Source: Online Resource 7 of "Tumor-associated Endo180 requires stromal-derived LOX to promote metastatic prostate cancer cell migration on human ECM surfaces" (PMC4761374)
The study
The authors grow human metastatic prostate cancer cell lines (PC3, VCaP, DU145) on tissue culture plastic, rat-tail type I collagen, or matrix laid down by human fibroblasts or osteoblasts, and film how they migrate. They also test the collagen receptor Endo180 and matrix crosslinking by lysyl oxidase.

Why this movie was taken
It is part of the basic comparison of cell lines and surfaces. It shows PC3 cells, a line from a bone metastasis, on matrix made over 10 days by HCA2 dermal fibroblasts, which were then removed by freeze-thaw and detergent. No knockdown or inhibitor is listed. Single greyscale panel, apparently transmitted light, with no fluorescent marker, printed clock or scale bar. Cells were allowed to adhere before imaging. The caption gives 2 frames/h for 24 h, played at 6 frames/s; this file has only 22 frames, so the real interval or span is uncertain. Pixel scale is not given.

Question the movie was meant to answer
What shapes do the cells take, and how, if at all, do they move on this matrix, singly or in groups?

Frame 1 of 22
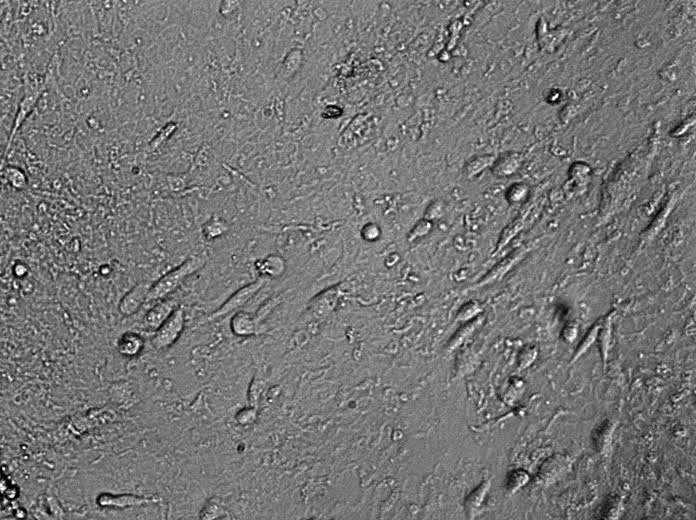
PC3 cells, from a prostate cancer bone metastasis, have settled on a fibrous mat that dermal fibroblasts built and left behind. In other work fibroblasts lay down fibronectin either as a random mesh or, when stretched or tumour-associated, as aligned fibres that steer cancer cells (PMC4321168). A carcinoma cell grips such fibres mainly through integrins, pushes out an actin-driven front and pulls up its rear with myosin; Endo180 takes up collagen, and its endosomes can drive the Rho–ROCK–myosin signal for rear retraction (PMC9033714). PC3 cells lack α-catenin and on flat matrix pass one another without stable junctions, though in 3D Matrigel they move in clusters (PMC3554680), so single-cell movement is plausible. The experiment asks whether this native matrix sets their shape and whether they travel alone or together.

At the start the population is mixed. Many cells have already polarised into narrow spindles with tapered ends, while others remain compact and rounded, probably still spreading, weakly attached, dividing or dying; one frame cannot say which. Most spindles, including those left of centre and those in the close-up, lie along roughly the same diagonal as the streaks in the mat, which suggests contact guidance by the fibres. Cells sit singly or in loose clusters of a few, with no cohesive sheet. The granular patches are probably matrix and fibroblast remnants, which makes thin, flat cells hard to distinguish. Movement itself is not yet shown.

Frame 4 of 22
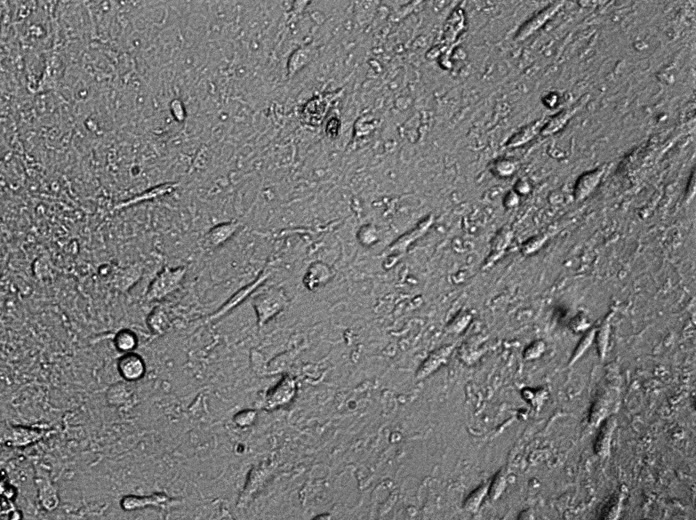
PC3 cells are crawling mainly as individuals, and several follow the diagonal of the mat, which strengthens the contact-guidance reading. A spindle near the lower edge advances up the diagonal, another at lower left slides the opposite way along its own axis, and one at right-centre shortens as it shifts, as if pulling in its rear. Travel in both directions suggests that the fibres set an axis rather than a heading. Movement is uneven: the V-shaped pair of spindles at right stays in place, while a long central spindle narrows with little net travel.

Shape is also reversible. Several compact cells in the middle flatten or elongate, so at least some of the early rounded cells were still spreading, probably by building new adhesions and actin protrusions. Right of centre, a cell rounds fully and is replaced by two smaller touching cells, most likely a division. The two bright spheres at left are more likely neighbours rounding together than daughters: one was already round beside an angular cell, and each sphere is now at least as large as that first one. No cohesive group forms.

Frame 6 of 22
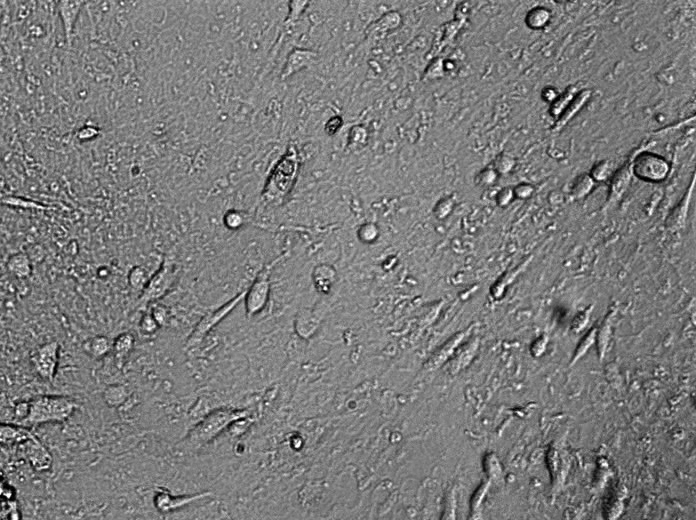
PC3 cells keep migrating individually while several drop out to divide. Next to the earlier presumed daughters at right, a partly flattened cell rounds completely, then two smaller cells lie in its place. Nearer the right edge an oval cell is likewise replaced by two touching cells, and at left a granular cell beside the former spheres rounds and gives two more. The spheres themselves give way to several smaller or elongated cells, so at least one of them probably divided. Probably each cell loosens its adhesions and stiffens its actomyosin cortex to divide, then respreads. The large rounded cell near the right edge and the small one left of centre may be following, but could also be detaching.

Meanwhile, a left-hand spindle slides quickly along its own axis, nearer horizontal than the main diagonal, so local fibres or its own polarity may steer it. The long central spindle, nearly stalled before, moves down the diagonal, and its broad neighbour narrows into line. The V-shaped pair stays in place; two cells at upper right shift together, but no cohesive group appears.

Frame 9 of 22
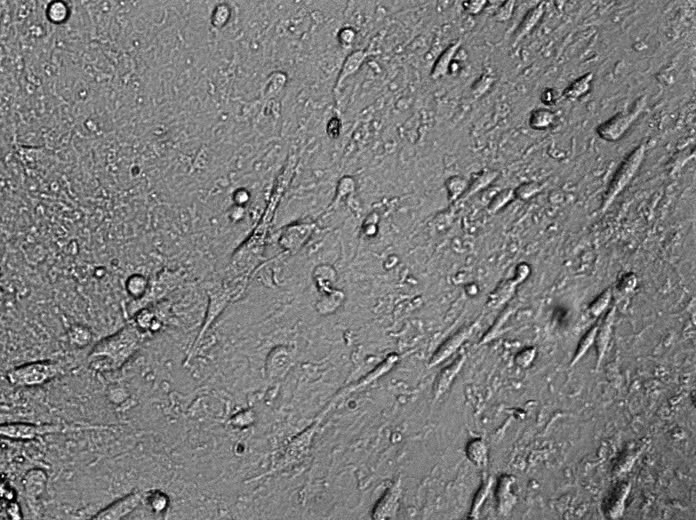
The PC3 cells are repeatedly extending, contracting and re-polarising along the mat's axis. In the lower centre, a broad flat cell narrows into a spindle and stretches up the diagonal, while a nearby spindle slides down it; this fits protrusion at one end and delayed release of the other. The right-centre cell draws into its upward process, becomes compact, then appears to send a new process downward. If it is one cell, it has swapped front and rear without leaving the axis.

The central granular cell likewise contracts, then thins into a long spindle. Its former neighbours move apart. The small granular cell that has lain against the V-shaped pair slides along its flank to the upper tip, where another cell arrives, while the pair itself stays put.

Division continues. A sphere near the top, right of centre, is replaced by two touching cells, and the small sphere left of centre, round for several frames, gives way to two small ones. Several presumed daughters at right elongate along the diagonal, suggesting that fibres re-impose shape after division. The large rounded cell near the right edge probably flattens again, which argues against detachment. A newly rounded cell at upper left remains ambiguous.

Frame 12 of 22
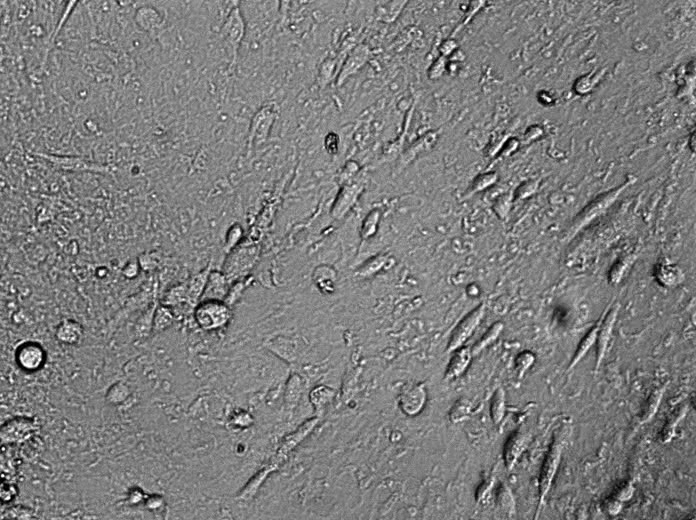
The PC3 cells keep alternating between crawling and rounding, and rounding again seems linked mainly to division. At upper right, a diagonal spindle becomes a sphere, then two small touching cells lie in its place; a spindle near the lower left edge does the same. In the lower centre, the body at the lower end of the long spindle rounds up beside a separate spindle, so two overlapping cells probably made that long shape; two small cells then lie end to end along the diagonal where the sphere was, another likely division. The left-hand spindle and a broad cell left of centre are now round too. They may be entering mitosis, with adhesions loosened and cortex tensed, but have not divided.

Travel does not require a spindle. One cell shortens at the lower edge and climbs steadily as a compact oval.

The small neighbour of the V-shaped pair leaves upward and the other arrival crosses its upper tip and goes, while the pair stays in place; if the pair are PC3 cells, their contacts are weak. More spindles gather at lower right, aligned but moving separately: shared fibres, rather than cohesion, probably order them.

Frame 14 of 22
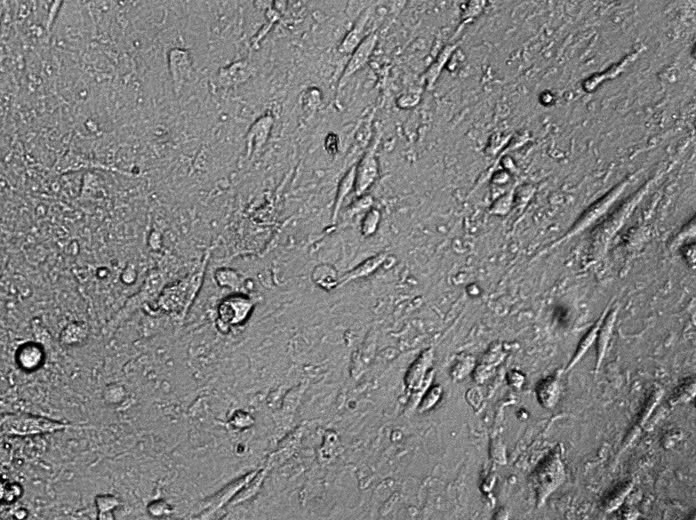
Individual PC3 cells crawl by stretching forward and then drawing themselves together. The clearest is the large lower-right spindle: it drives up toward the V-shaped pair as a very long, straight cell, and one frame later a broad, rhomboid cell lies in the middle of its former track, probably the same cell contracted by myosin once its end adhesions released. A compact, teardrop-shaped cell now sits against the pair's lower tip. It could be the spindle drawn up, but the oval cell that lay beside the spindle is nearer and closer in size. The pair does not move.

The fibres still set the axis. At right-centre a spindle lengthens greatly, with another parallel beside it, and two neighbours below centre shift together down the diagonal, perhaps sharing a track. A lower-left cell, though, extends nearly horizontally.

Presumed daughters at the lower-left edge separate and flatten, while those at upper right give way to elongated cells, supporting division followed by respreading. The rounded cell left of centre becomes angular and lobed: division or respreading. The far-left sphere stays unchanged, so prolonged mitosis, detachment or death are all possible.

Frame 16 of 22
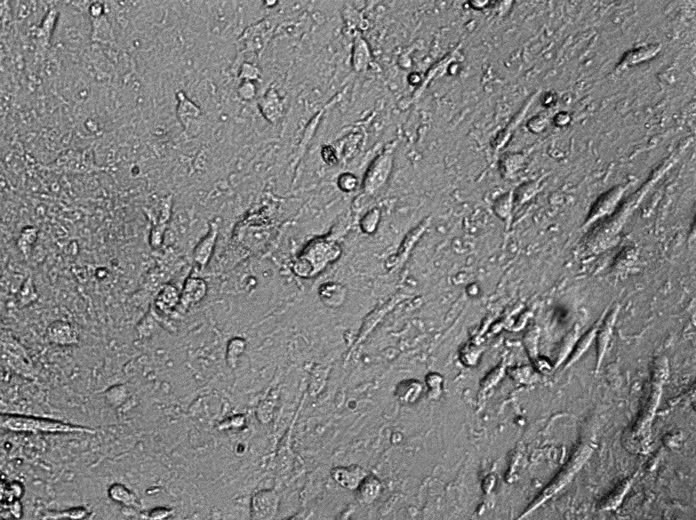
PC3 cells at right are gathering without fusing into a cohesive group. Several compact cells beside the V-shaped pair form a loose chain along the diagonal, but its members bend, elongate and change places separately. The teardrop-shaped visitor stays at the pair's lower tip, shortens and puts out a process, while another thin spindle appears alongside. Shared fibres and crowding, with only weak adhesion, probably explain this, though contact at that tip does last through the interval.

Polarity remains adjustable. The lobed, rounded cell left of centre respreads into a broad granular cell with a ragged trailing edge and climbs the diagonal; a small cell is left behind, so an unequal division cannot be excluded. A broad cell at lower right narrows and stretches into a long diagonal spindle, while one at upper right climbs the diagonal as it shortens, probably retracting its rear. The nearly horizontal cell at lower left also sharpens into a spindle but keeps its own axis.

The far-left sphere disappears, which argues against prolonged arrest, though division, respreading and detachment remain possible. Near the centre, one of two adjoining spindles is apparently replaced by a small sphere; it has not visibly divided.

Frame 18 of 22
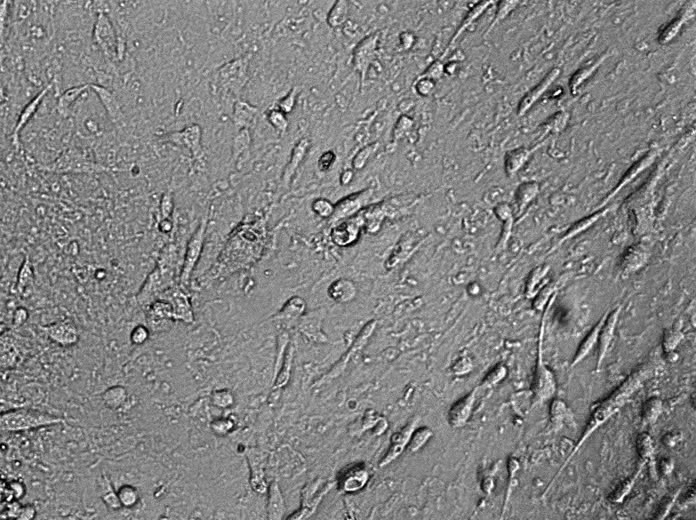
PC3 cells are breaking up their loose gathering at right. The visitor at the V-shaped pair's lower tip first bows into a crescent, then slips away below, its body followed by a long, thin process that still reaches the cells above. That is probably a tail whose old adhesions release slowly while myosin pulls the body along. The pair stays put, and the visitor's contact proves reversible. The chain also splits, leaving two teardrop cells nearly tip to tip and a couple of ovals near its upper end.

The large lower-right spindle climbs the diagonal with a broad front and tapering rear. Farther up, a dark spindle compacts into two bright lobes, then two slender cells lie end to end along the diagonal: probably division followed by quick fibre-guided respreading, although overlap with its neighbour obscures their identity. Left of centre near the top, an oval cell likewise gives way to two small touching cells, another likely division.

The broad granular cell near the centre keeps climbing, trailing fine strands that are probably retraction fibres. The nearly horizontal cell at lower left widens and withdraws its tip, so extension there was not sustained advance.

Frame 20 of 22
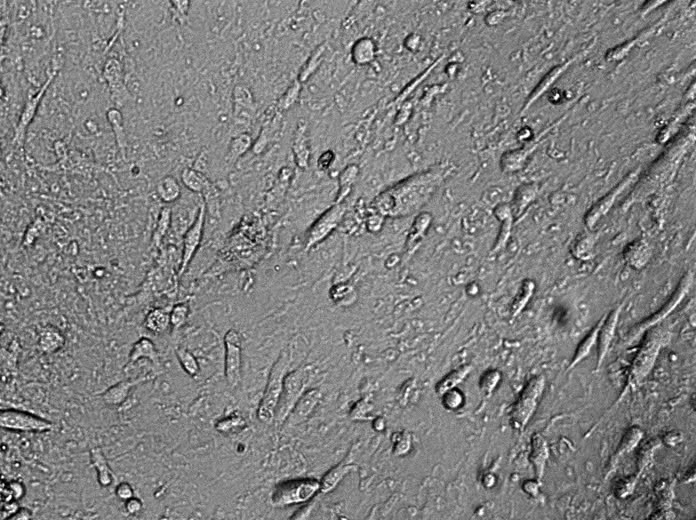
PC3 cells are finishing the retraction phase of crawling. The long-tailed cell first reels its process into a thick club, then becomes a short, broad spindle lower down: probably the old rear adhesions let go and myosin pulled the tail into the body. The large lower-right cell shortens and broadens as it climbs, but leaves a thin trailing strand and short spikes along its edge, probably retraction fibres still attached to the matrix.

Division continues alongside. At lower left, a sphere is replaced by two small touching spheres, a likely division, while near the top an elongated cell rounds up, possibly for mitosis. Rounding is not always division: the bright cell at the bottom elongates and shifts away undivided. A new sphere beside the teardrop cells is unresolved.

The V-shaped pair still holds its place while every cell that meets it moves on. Its outline has changed slowly, the right member thinning and tilting and the left one filling out, so it could be two sluggish, anchored cells or pliable fibroblast residue tugged by its neighbours. Either way it is weak evidence about cell–cell contact.

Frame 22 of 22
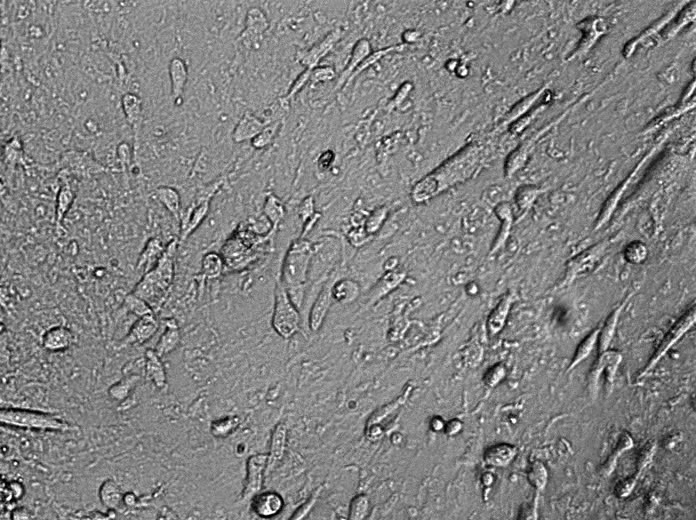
PC3 cells end the movie still migrating, dividing and reshaping, with no settled form or cohesive sheet. The large lower-right cell loses its spiky, broad outline and becomes a slim spindle a little farther up the diagonal, supporting release and recoil of its rear attachments. The broad central cell also stretches up the diagonal, its apparent nucleus near the blunt lower end, consistent with protrusion ahead of the nucleus.

Two lower-centre neighbours probably send long, thin fronts almost vertically and then draw up their bodies side by side: local pairing, off the main axis, that may reflect a shared track rather than adhesion. Beside the V-shaped pair, a passing cell flattens, then arches at its tip.

The sphere beside the teardrop cells is replaced by two touching cells that stay together, a likely division. The rounded cell near the top gives way to two slender cells, probably respread daughters. The bottom cell that had moved off undivided now rounds, as does a granular cell at right; both may be entering mitosis, but their outcome is unseen.

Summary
PC3 cells crawl over the fibroblast-made mat by extending a narrow process, gripping the matrix and pulling up the rear, probably through integrin adhesions and actomyosin, which are not labelled here. At frame 1 spindles and compact cells coexist. By frames 4–6 individuals slide both ways along the diagonal, so the fibres probably set an axis rather than a heading. In frames 9–14 cells stretch, shorten and sometimes seem to reverse. Probable divisions punctuate every interval from frame 4 to the end, except that none is clear in frames 12–16: a cell rounds, two small cells take its place, and elongated cells often follow. A loose gathering at right forms by frame 16 and splits by frame 18, when one cell trails a long tail that it reels in by frame 20. At frame 22 cells are still migrating, dividing and rounding, and alignment at right is as strong as at the start. Elapsed time is uncertain: about 10.5 h at the stated 30-min interval, or about 24 h if the file covers the full recording. Cells change between frames about as much as control-knockdown PC3 cells do in the paper's 48-frame film on fibroblast matrix, which weakly favours the shorter span.

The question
On this matrix PC3 cells are often elongated spindles, alongside teardrops, broad flat cells and transient spheres. They move mainly as individuals, commonly along the diagonal streaks in the mat (frames 4, 9, 14, 18 and 22). Neighbours sometimes travel in parallel or touch for several frames, but they separate or move independently, and no cohesive sheet forms (frames 16–20). This fits PC3 cells' lack of α-catenin and their unstable contacts on flat matrix in other work (PMC3554680). Guidance is well supported: on a scale from 0 (random) to 1 (parallel), cell alignment is about 0.87 at right and 0.5 at left, against about 0.15–0.3 in the paper's PC3 films on plastic and collagen. It remains a correlation, since the fibres are not labelled and some cells move off-axis. Speed and persistence cannot be given without a pixel scale and a certain interval, and coarse sampling makes some identities doubtful.

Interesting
First, probable daughters often elongate along the diagonal soon after rounding (frames 9, 12, 18 and 22). The matrix, or retraction fibres kept through mitosis, may restore polarity; in other cells such fibres carry a memory of the interphase shape (PMC7614879). I am moderately sure; labelled nuclei and fibronectin, filmed every few minutes on aligned and random matrices, would test it.

Second, alignment is stronger at right than at left throughout. The stationary texture beneath is strongly ordered at right, along the same axis as the cells to within a few degrees, and almost disordered at left. Local fibre order probably tunes guidance, although slow cells add to that texture and density or cell state could differ too. I am fairly sure of the difference and moderately sure of its cause; mapping fibre orientation against individual tracks, with and without lysyl oxidase inhibition, would test it.

Third, large granular cells with dark or vacuole-like inclusions recur near the centre (frames 6, 14, 18 and 22). They could be taking up matrix or fibroblast remnants, but stress, dying cells or cells lying over debris would look similar, and I cannot be certain it is the same cell. My confidence is low; fluorescent matrix with a lysosome marker and a viability dye would distinguish these, and Endo180 knockdown would test whether that collagen-uptake receptor contributes.

